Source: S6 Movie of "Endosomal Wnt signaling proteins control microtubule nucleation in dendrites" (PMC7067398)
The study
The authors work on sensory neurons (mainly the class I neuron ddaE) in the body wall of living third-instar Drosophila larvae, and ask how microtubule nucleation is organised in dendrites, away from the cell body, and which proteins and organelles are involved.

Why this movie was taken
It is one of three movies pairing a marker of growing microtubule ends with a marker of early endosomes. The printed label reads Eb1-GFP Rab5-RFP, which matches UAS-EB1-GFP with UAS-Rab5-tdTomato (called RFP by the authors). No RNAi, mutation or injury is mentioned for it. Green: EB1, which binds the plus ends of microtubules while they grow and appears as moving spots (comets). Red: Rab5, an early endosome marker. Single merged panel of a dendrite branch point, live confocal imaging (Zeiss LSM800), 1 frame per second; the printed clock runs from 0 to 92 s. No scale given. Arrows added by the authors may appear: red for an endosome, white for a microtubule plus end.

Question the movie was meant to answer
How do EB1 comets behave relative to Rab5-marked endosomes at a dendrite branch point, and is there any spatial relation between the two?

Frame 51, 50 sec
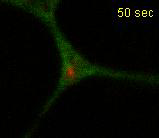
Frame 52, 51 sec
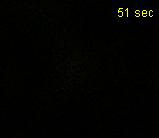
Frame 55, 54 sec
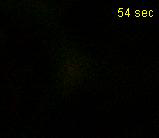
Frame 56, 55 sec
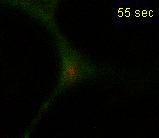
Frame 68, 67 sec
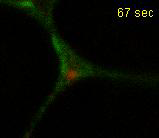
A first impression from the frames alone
A comet first becomes distinct touching the endosome after about three clear frames with none in the junction. Frames: EB1 in the junction is diffuse at 55-57 s. A weak rim patch is present at 58 s, a compact comet touches Rab5 at 59-60 s, and it is well along the broader arm by 63 s while Rab5 stays put. Established: EB1 marks only growing plus ends. Inference: this is the movie's cleanest candidate for a microtubule starting at or beside an endosome. Regrowth of a stable microtubule whose shrunken end lies there looks identical.

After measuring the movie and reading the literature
Microtubule growth starts beside an endosome; already published
In one nerve-cell branch point, a growing microtubule tip appears within one second right beside an early endosome, but this could be chance closeness, and it seems to be the very event the authors print in their own Figure 6C.

What fails or cannot be tested comes first. Closeness to the endosome proves little here: 43% of the junction, and 54% of the wall the comet follows inside it, lies as near to Rab5 as the comet's first position. This movie has no minus-end or gamma-tubulin marker and one focal plane, so new nucleation and regrowth of an old microtubule cannot be separated. It is one event in one junction.

The event itself is real. After a blurred stretch the branch point is readable at 55-58 s and holds no comet in four of four frames. At 59 s a compact EB1 comet is present on the left wall, its tail against the Rab5 endosome. Green there rises from 41-53 to 162 in one frame while the junction centre does not change. A template that excludes the event gives z 1.1-3.8 before and 18.0 at 59 s. The comet is 11 px from the Rab5 centre at 59 s and 32 px at 63 s; the endosome stays put. The faint patch at 58 s is matched by one at 55 s with nothing between, so it is no precursor.

Kymographs show no approaching comet, and a copy implanted in the narrow arm or junction would have stood out. The right arm is defocused in those seconds, so entry from there or from depth remains possible. Later tracking is uneven: the front is near (56,44) at 63 s and again near (55,43) at 67 s, with a blurred gap between. One pausing comet or two comets both fit.

The best reading is a plus end starting to grow in this corner, about even odds that it is newly nucleated; the endosome's role is untested here. The case for endosomes rests on the paper's counts: 15 of 15 Rab5-associated starts were dsh-positive, against 60% of Rab5 puncta. The authors concede that new comets can be rescues and removed only discernible ones.

It is not new. S6 is titled as showing comets initiating from Rab5 endosomes, and Fig 6C appears to print this comet: stamps 32, 34, 36 and 41 s resemble clock 59, 61, 63 and 68 s, supported by a corner patch present at 59-61 s and absent at 31-36 s. The 1 s panel does not fit, and I matched by eye. This is a labelling matter only.

S4, S5 and S10 show similar author-selected events; S13 could not be judged. Confirmed as an observation, partly supported as an interpretation, already published.

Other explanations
1) Regrowth (rescue) of a microtubule whose shrunken end lay there: about 30%. Indistinguishable with EB1 alone; the paper says new comets can be rescues and excluded only discernible ones. An earlier comet on the same wall (32-41 s) fits it as well as it fits nucleation. 2) A comet entering the focal plane from the right arm or from depth: about 17%. For: right arm defocused; Rab5 sharpens a little from 58 to 59 s (90 to 113). Against: about 4-fold local rise with the junction centre unchanged at 34. 3) Display, arrow or bleed-through artefact: about 3%; no arrow in these frames and red at Rab5 only rises from 83 to 102. Separate from these, chance closeness to the endosome is fully compatible with a real new microtubule.

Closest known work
Nearest: PMC7067398 (source; passages read, figures viewed): same event, same reading, with dsh dependence and the rescue caveat. Nothing is left as new except the apparent clock mismatch of Fig 6C and the chance estimate for this one junction. PMC11703082 (opened, passages read): same line of work, endosomal nucleation sites at branch points, spawning defined by at least 3 preceding comet-free frames; differs in testing Wnt ligands and clathrin. PMC7375809 (abstract only): RAB-11 endosomes co-migrate with a dendritic organising centre in C. elegans. PMC7394546 (abstract only): nucleation at the somatic Golgi in fly neurons.

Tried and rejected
Rim patch at 58 s as precursor: not accepted. Arrival from the narrow arm: no streak, implant would have stood out. The arrowed 32-38 s event as the source of Fig 6C: disfavoured by the corner patch. Closeness as evidence for the endosome: failed the chance test. First template contained three run-up frames; rebuilt without them, result unchanged. Peaks at 32-34 and 36 s are arrow pixels, so that event was not measured. Searches for regrowth hotspots found nothing closer.

